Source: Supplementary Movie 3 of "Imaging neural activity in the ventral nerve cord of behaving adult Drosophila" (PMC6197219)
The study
The authors open the dorsal thorax of adult female Drosophila, removing flight muscle and part of the gut, so that the ventral nerve cord (VNC) can be imaged by 2-photon microscopy while the tethered fly moves its legs on an air-supported ball.

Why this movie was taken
It demonstrates coronal (x-z) imaging of the VNC, made with a piezo-driven objective. The whole nervous system expresses GCaMP6s (cyan, brighter when calcium rises) and tdTomato (red, activity-independent anatomical reference); genotype GMR57C10>GCaMP6s; tdTomato. Top left: fluorescence. Top right: %ΔF/F of GCaMP6s, colour bar about -30 to 180. Bottom left: infrared side view of fly and ball, clock in seconds. Bottom right: forward and sideways (mm/s) and rotational (deg/s) velocities from ball movement; the dashed vertical line marks the current time. Images were computationally registered to correct tissue movement. Shown 4x faster than real time, from about 5 to 87 s. No scale bar; no structures labelled.

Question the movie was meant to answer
Can neural activity be recorded across VNC depths in a behaving fly, and how does fluorescence vary over time, across the section and with the fly's movements?

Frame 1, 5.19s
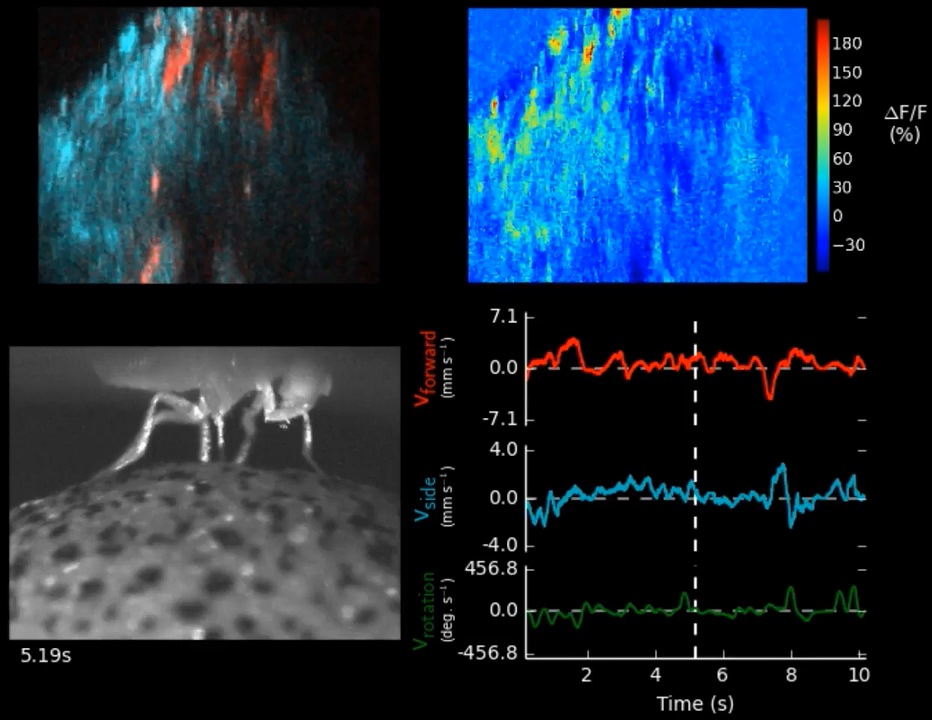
The ventral nerve cord is the fly's counterpart of the spinal cord. Descending axons bring commands from the brain, leg sensory neurons report touch, load and joint position, and local interneurons combine these to drive motor neurons. Known anatomy places wing, neck and haltere circuits mainly dorsally and leg circuits more ventrally [PMC6019073], so a coronal section samples several levels at once, with dorsal presumably uppermost. Because nearly all neurons carry GCaMP6s, each region reports pooled calcium from many neurites and cell bodies, and the indicator's slow decay spreads brief spiking over roughly a second. The experiment asks whether these signals vary with depth, side and movement.

At 5.19 s calcium is unevenly raised. Neurons in lateral and dorsal patches of one half stand at about 60–120%, with dorsal hotspots higher, although that half as a whole averages only about 20% above baseline; much of the midline and opposite half sits near or slightly below zero. Paired tdTomato-rich structures, possibly axon tracts, remain visible on both sides, so the opposite half has not left the plane. Both GCaMP6s and tdTomato are dimmer there, though, so poorer optical access could hide some of its activity. The fly stands on the ball, drifting forward at about 1 mm/s shortly after a small turn. One frame cannot separate asymmetric leg use from unequal access.

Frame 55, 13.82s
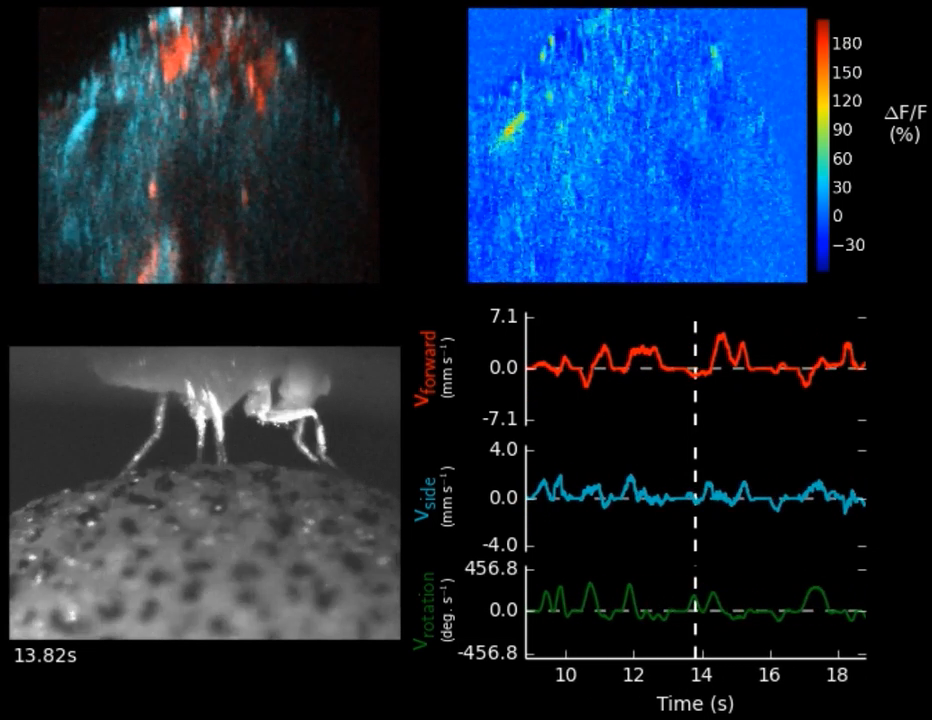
Calcium across the dominant half of the cord declines slowly as the fly's movement becomes more broken. Its average stays near 14–20% through the steps and turns up to about 13 s, then falls to about 6% by 13.82 s after forward motion stops, leaving one lateral, streak-like region at roughly 90–120%. A fall spread over a second or more suits lower spike rates filtered through GCaMP6s.

Individual hotspots change much faster. The more medial dorsal ones disappear at 7.8–8.0 s and are back by 8.4 s, and most disappear again at about 11.05 s and return 0.3 s later. A spot on the opposite side brightens each time they go, and tdTomato outlines change. GCaMP6s should not decay and recover so quickly, so the cord is probably slipping between positions in the plane. These swings therefore do not show separate dorsal and lateral neuron groups.

The turn explanation raised earlier looks weaker: same-direction turns became more frequent while the one-sided calcium waned. The lateral region is bright near turns at 8.02, 11.05 and 13.82 s, perhaps reflecting leg motor or sensory activity, but two of those views fall in the displaced position.

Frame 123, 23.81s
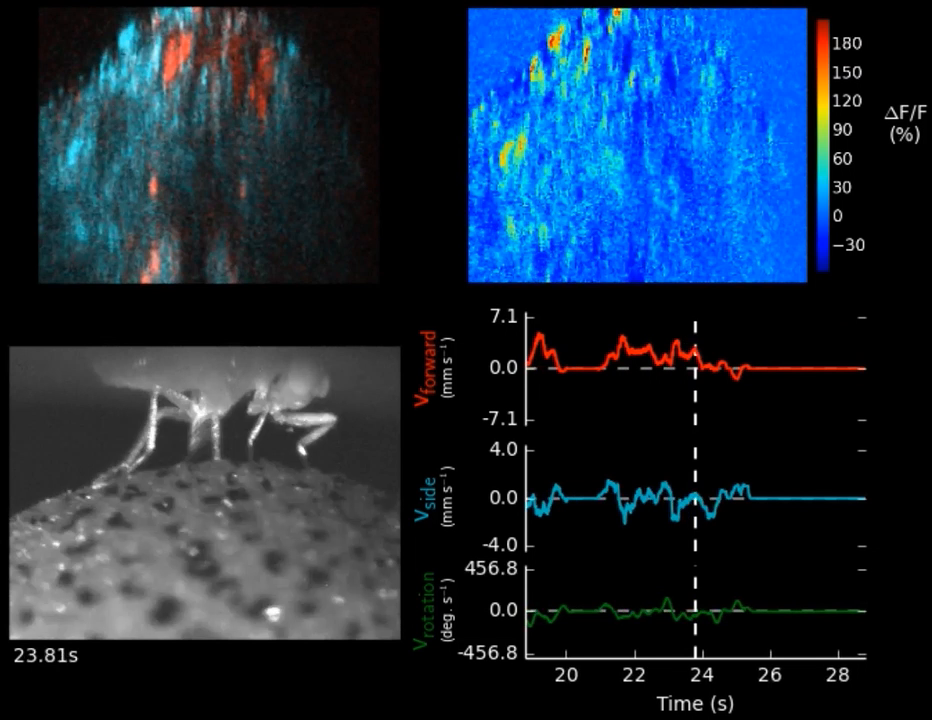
Calcium in the cord rises with each bout of movement and sinks in the pauses, whichever way the fly moves. The dominant half averages about 11–12% around the forward bursts of 14.5–15.3 s, then sinks to about 1% by 17.0 s after a pause. It is back to about 7% at 17.48 s, during a large turn and before forward walking resumes, and reaches 11–13% during the forward bursts of 18–20 s. It drops to near zero after a second pause at about 21.1 s and recovers to about 15% in the longer walk that follows. The opposite half shows the same rises and falls at smaller size. Turning thus seems to recruit the section as well as stepping does, with GCaMP6s smoothing both. Leg motor, sensory and descending neurons probably contribute together.

During the walk from about 21 s, dorsal hotspots join in, reaching roughly 120–180% by 23.81 s while a front leg is lifted; these sites cannot be assigned to a cell type. The opposite dorsolateral spot jumps from about 10% to 130% within 0.2 s at 15.42 s, while the tdTomato outlines change, and it fades as dorsal hotspots appear. That is quicker than pooled calcium normally builds, so tissue displacement is a likelier cause than forward walking.

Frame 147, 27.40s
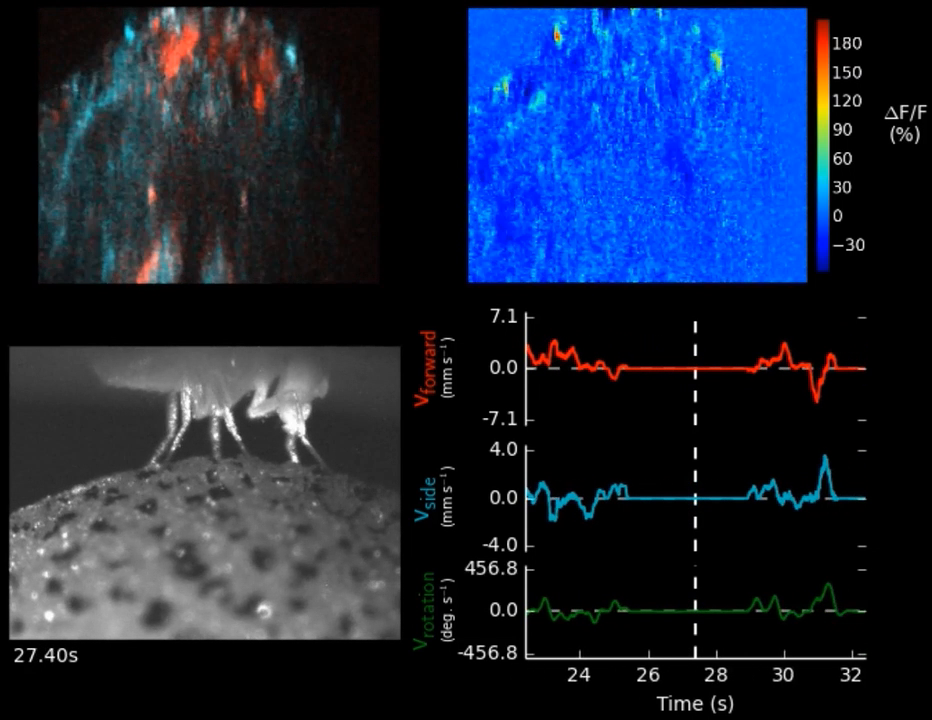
Neurons in both halves of the cord quieten as walking ends, and the standing fly then extends its proboscis. The dominant half's average falls from about 10% at 25.3 s to about −7% by 27.40 s, and the dimmer opposite half follows from near zero to about −5%. tdTomato brightness holds steady, so this is probably real calcium loss. The fall is smooth over about two seconds, as expected if firing drops and GCaMP6s then decays; its reported half-decay ranges from about 0.4 to 1.8 s in mouse cortex [PMC4177405]. Dorsal hotspots stay high through 25.01 s as forward motion slows and briefly reverses, weaken by about 25.7 s, and are largely gone by 26.20 s.

The fade starts before the proboscis moves. From about 26.3 s it pushes out below the head, between front legs that stay planted on the ball, and is fully out by about 26.7 s.

The opposite dorsolateral spot brightens at 25.7–26.2 s with the ball still, so indicator decay cannot explain it; tdTomato outlines change alongside, so tissue has probably shifted through the plane. A curved lateral band remains visible in GCaMP6s despite low ΔF/F along most of it, so much of its brightness probably reflects resting indicator rather than raised calcium.

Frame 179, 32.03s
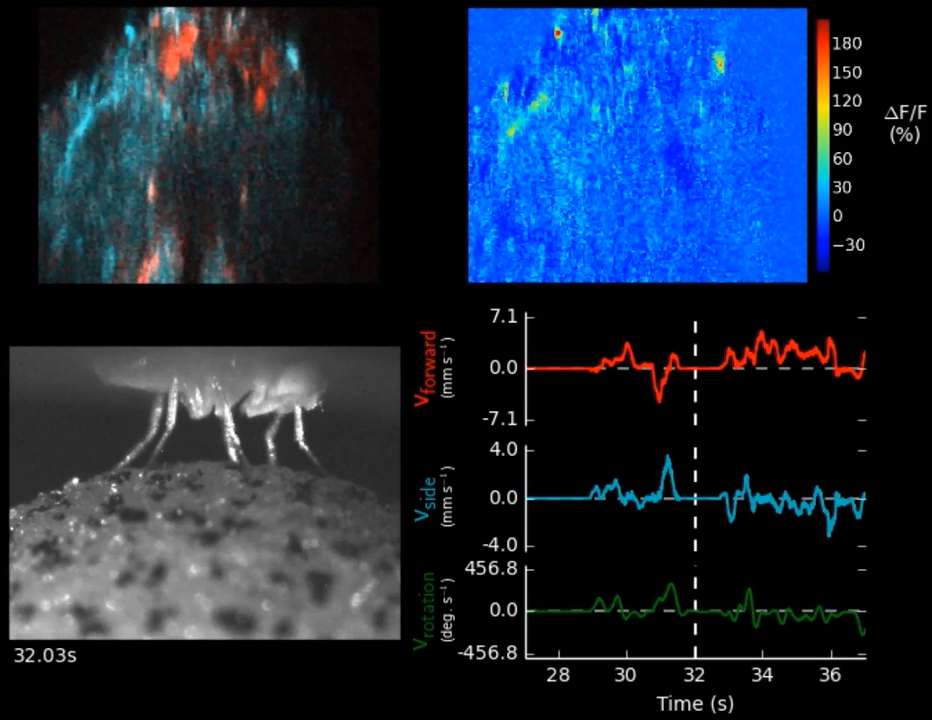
Neurons in both halves keep losing calcium until the fly moves, then recover within about a second. With the legs planted and the proboscis extended, the dominant half sinks to about 16% below baseline and the opposite half to about 10% below by 29.0 s. Extending the proboscis therefore brings no broad rise in this section. The proboscis retracts at about 29.0–29.3 s as stepping begins, and the dominant half climbs back to about zero by 30.3 s, with lateral, ventral and dorsal regions rising together. The signal looks weak only because it starts from so low.

The lateral region rises further, to roughly 90%, at 31.07–31.27 s during a backward burst with a sideways step and turn. Forward walking is thus not the only movement that recruits these neurons. About half a second after the ball stops, the streak is still raised at 32.03 s, plausibly through slow GCaMP6s decay.

One compact dorsolateral site exceeds 150% at 28.20, 29.00 and 31.43 s, yet is near baseline in the view at 28.60 s between the first two. The opposite dorsolateral spot is bright when the compact site is absent. Such rapid exchange, with no leg movement during the stand, is better explained by the cord shifting through the plane than by firing.

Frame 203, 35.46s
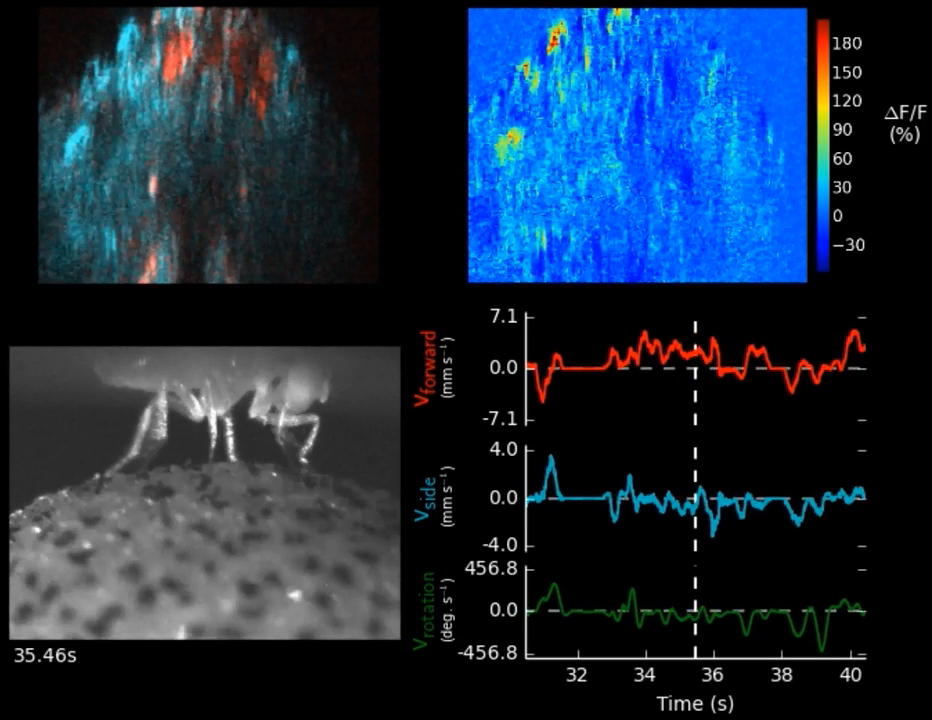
Neurons in both halves of the cord are recruited as the fly starts a sustained walk. The dominant half's average climbs from about −2% at 32.7 s to about 14% at 35.46 s, and the opposite half from about −4% to 4%. The lateral site is already 80–100% at 33.0–33.6 s, partly because it was still raised from the earlier movement. Measured from their own starting levels, however, lateral, ventral and dorsal sites reach half of their rise within about 0.3 s of one another, less than the gap between successive images, so no order of recruitment can be read from this bout.

Dorsal hotspots climb to about 150–180% by 35.13–35.46 s even though forward speed has dropped from a peak near 5 to about 2 mm/s. With the average still rising too, calcium probably sums across steps more than it follows instantaneous speed.

Just before walking, at 32.66 s, the compact dorsolateral site jumps to about 200% while the opposite spot vanishes; 0.4 s later the two have exchanged again. The opposite spot fades once more by 34.23–34.66 s as the streak becomes a compact patch and tdTomato outlines narrow, so displacement probably shapes part of the pattern.

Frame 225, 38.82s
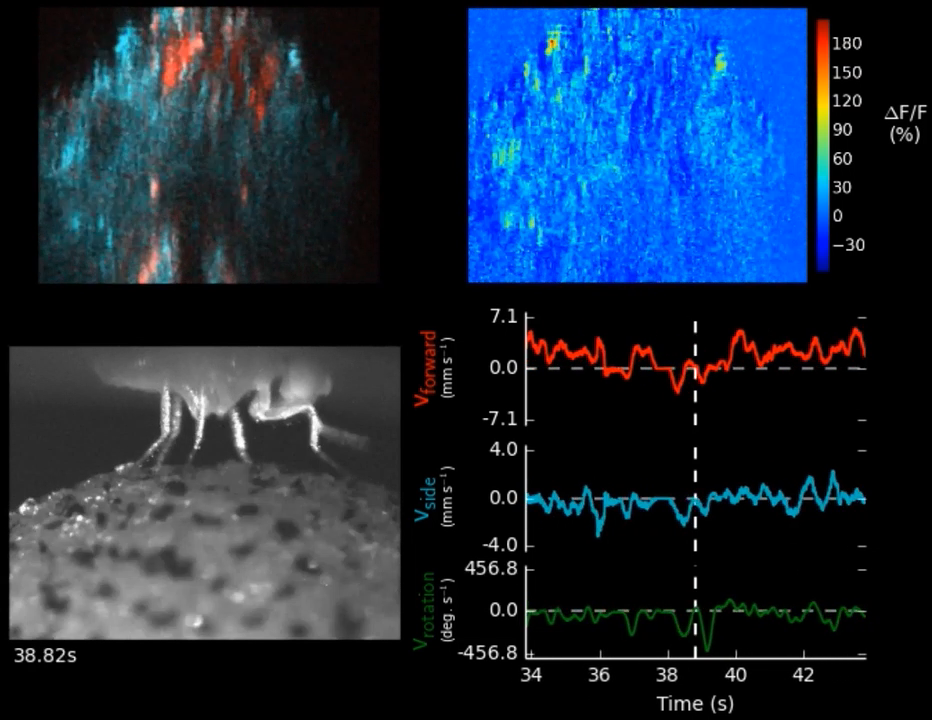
Neurons in the dominant half of the cord keep their calcium raised as steady walking breaks into short bouts, then weaken during a backing turn. Dorsal hotspots stay near 120–180% through a halt with slight backing at 36.56 s and a pause at 37.89 s. GCaMP6s decay can bridge gaps this short, so persistence alone does not show continued firing.

The lateral streak varies more, reaching about 120–150% at 36.56–37.29 s, dimming in the pause and partly recovering at 38.19 s as the fly backs up. By 38.82 s, after that backward burst and a turn, both groups have shrunk and the streak is near 60–90%. The stronger response at 31.27 s followed backing with a turn and sidestep in the opposite direction, so backing alone is not enough; direction might matter, though two examples cannot show it.

The opposite spot appears at 36.56 s, vanishes, and returns more weakly at 38.82 s, again with altered tdTomato outlines, so displacement remains a likely contributor.

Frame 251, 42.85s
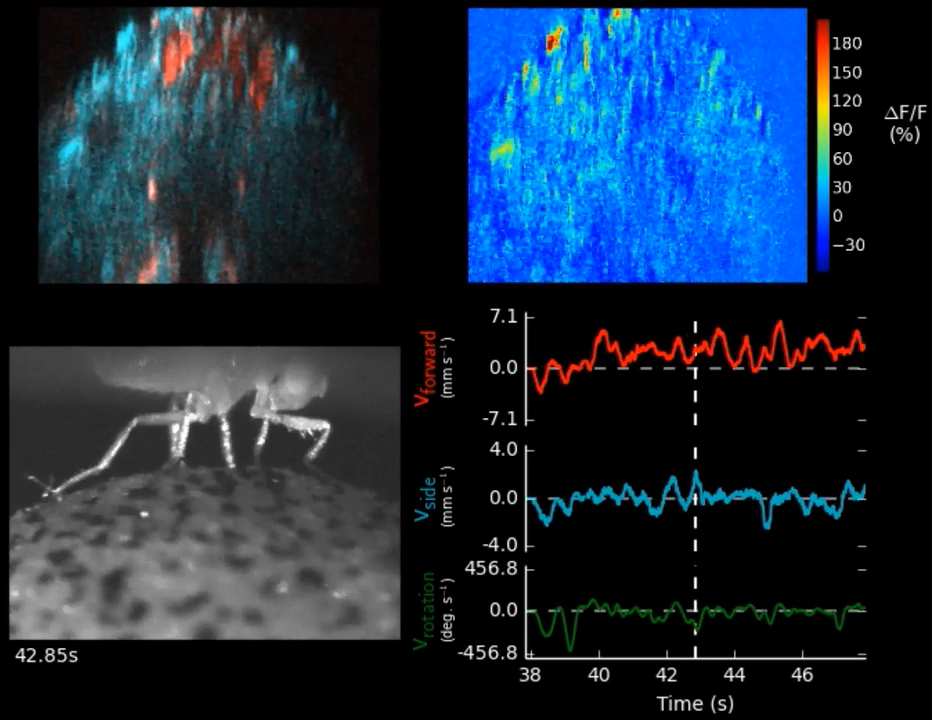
Neurons in both halves of the cord gain calcium again as the fly turns and then settles into a sustained forward walk. The dominant half's average rises from about 7% to 13–15% over roughly three seconds and the opposite half's from about 4% to 8–9%. The lateral and dorsolateral sites are both already raised, to roughly 110–150%, by 39.39 s, just after a brief backing movement and a large turn. That turn had the same direction as the one before the weaker response at 38.82 s, so my suggestion that turn direction matters loses support.

Walking begins near 39.8 s, and dorsal hotspots jump to about 180% by 40.4 s, only about half a second later. They then fade by 41.35 s, return to 160–180% at 42.02 s and change again by 42.45 s, while forward speed stays at about 2–5 mm/s. The dorsal signal therefore does not build gradually in this walk. It flickers from one image to the next, largely opposite to the dorsolateral spot of the other half, and the tdTomato outlines change too, so displacement probably drives much of it.

The slower rise of the half averages is the better evidence of recruitment. It favours continued firing during stepping, summed by GCaMP6s, rather than tracking of speed.

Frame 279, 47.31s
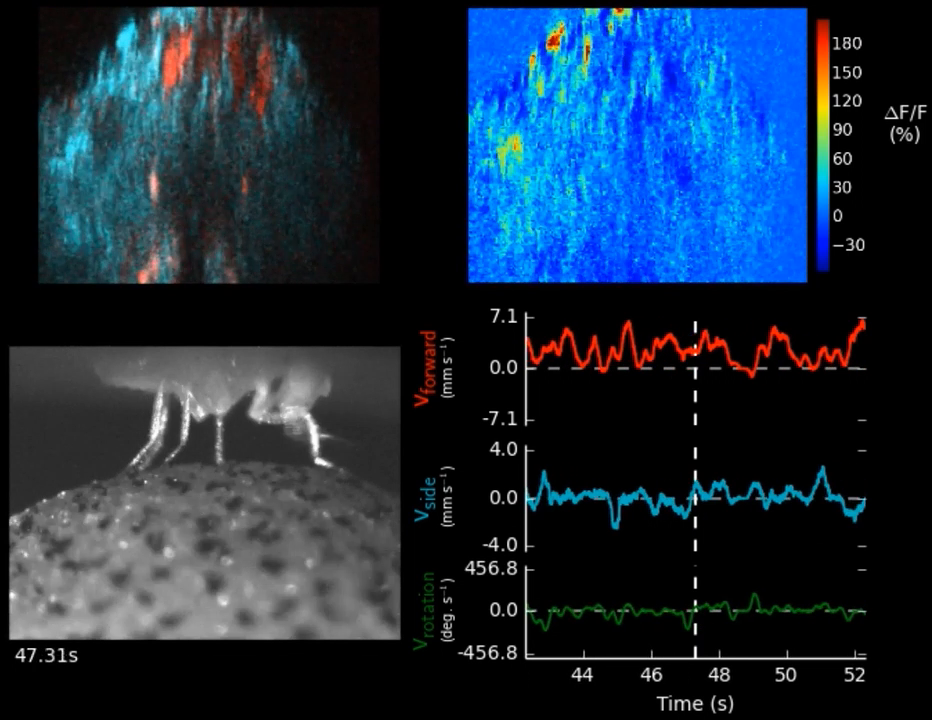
Neurons in both halves of the cord hold a plateau of raised calcium while the fly walks almost continuously. The dominant half averages about 13–17% and the opposite half about 5–10%, its highest so far, although forward speed swings between about zero and 6.5 mm/s. Calcium across the section thus follows ongoing movement more than momentary speed, with slow GCaMP6s smoothing across steps.

The single hotspots are far less steady. The dorsolateral one stays above about 140% but shifts position between images, while more medial dorsal sites swing from about 140% to 60% or less and back within half a second. The lateral group is near 120–150% at 43.52 s, weak at 45.62 s just after the fastest burst, and recovered by 45.9 s, again with a changed outline.

The opposite spot reaches about 180% or more at 43.52 s, is gone by 44.15 s, and returns briefly at about 46.2–46.5 s. So complete a loss in about 0.7 s is faster than GCaMP6s would normally decay, and the medial dorsal sites are weak when it is bright, strengthening the case for displacement. Both appearances coincide with a far-forward front leg, so stepping may itself move the tissue.

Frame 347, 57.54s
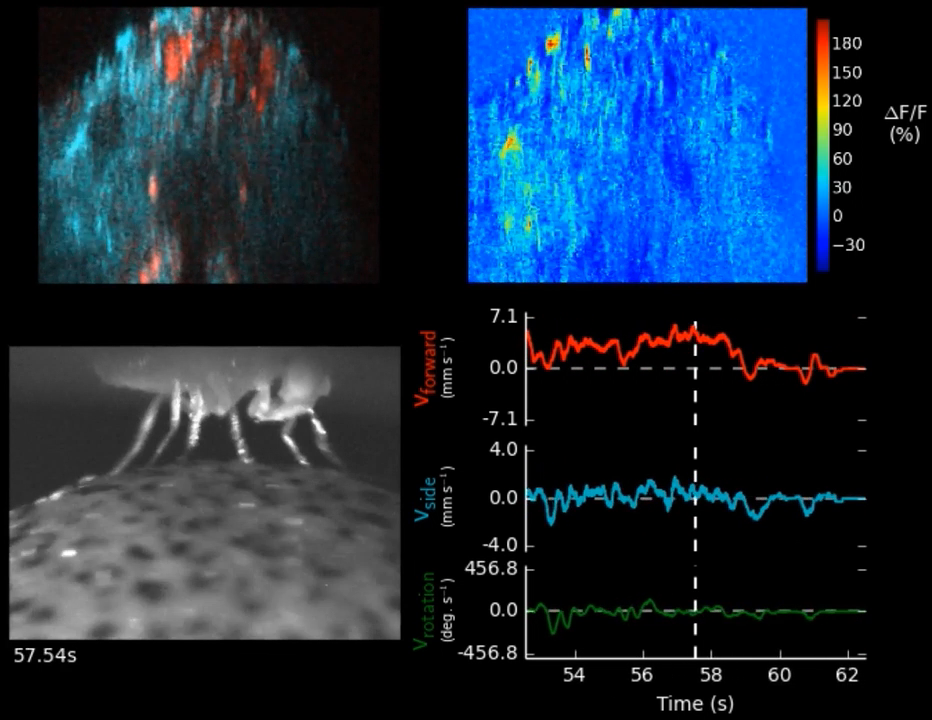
Neurons in both halves of the cord stay active through ten seconds of mostly forward walking. The dominant half's average remains at about 13–18% and the opposite half's at about 3–9%, through brief slowing near 49, 50.7 and 53 s and peaks of 6–7 mm/s. Steady calcium despite such changes in speed suggests that the section reports ongoing stepping, smoothed by GCaMP6s.

Dorsal hotspots usually reach 150–200%, but they weaken in single images at about 49.0, 51.1 and 51.9 s. At 51.94 s the opposite spot flares to about 200% although the fly is walking at about 4 mm/s, and by 52.38 s the dorsal sites are back and the spot has gone. These brief exchanges, with changed tdTomato outlines, probably reflect tissue displacement. By 57.54 s the medial dorsal sites have shrunk, but the average has not.

Spots ventral to the lateral group strengthen to about 70–90% from 55 s. These might be leg motor or sensory neurites.

The cord stays lopsided from about 54 s, when the fly walks nearly straight. Both sides' legs should be working similarly, and the dim half rises and falls with the bright one, so turning cannot be the main cause; a tilted plane or unequal optical access or health of the two halves is more likely.

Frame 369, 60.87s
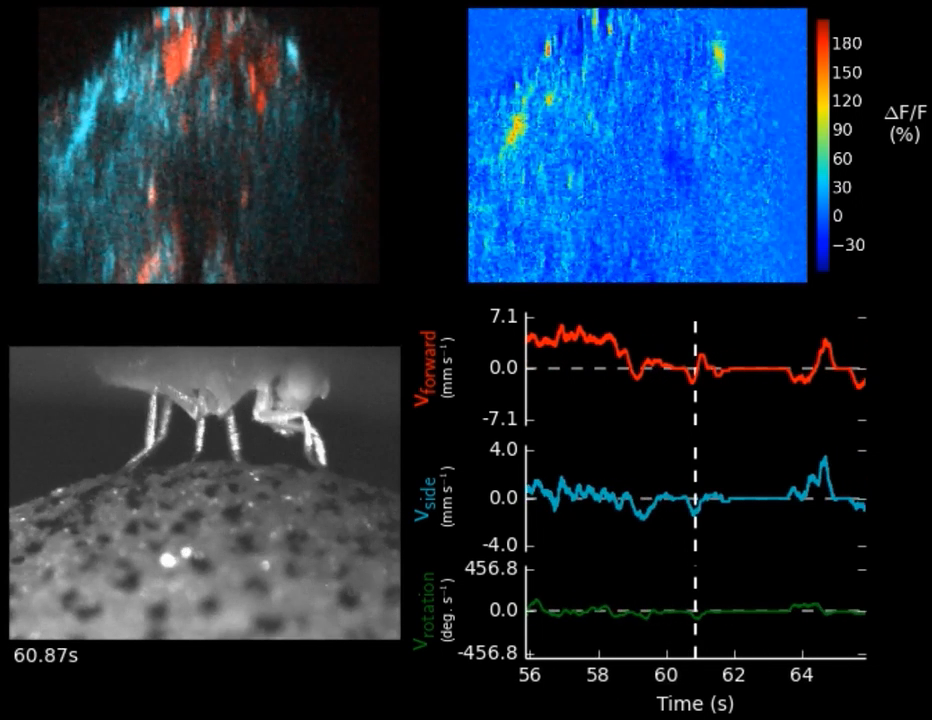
Neurons across the dominant half of the cord lose calcium as the long walk ends, but the groups part ways. Dorsal hotspots hold near 150% through 58.74 s while forward speed is already falling. They weaken after the brief backing at 59.14 s and are largely gone by 60.23 s, with the ball almost still. The ventral spots and diffuse signal fade too. This repeats the decline after the 21–25 s walk and fits reduced firing followed by GCaMP6s decay.

The lateral group does not follow: it re-forms as a streak of roughly 120% at 60.23 s, and stays near 90–120% as backing resumes at 60.87 s. Small leg adjustments could sustain it, since a front leg is raised and bent at 59.73 s and hind legs stretch back.

The opposite spot also returns from 59.73 s, again as walking stops and tdTomato outlines change. Probably the cord settles back toward its resting position, bringing that spot into the plane and perhaps exaggerating the streak.

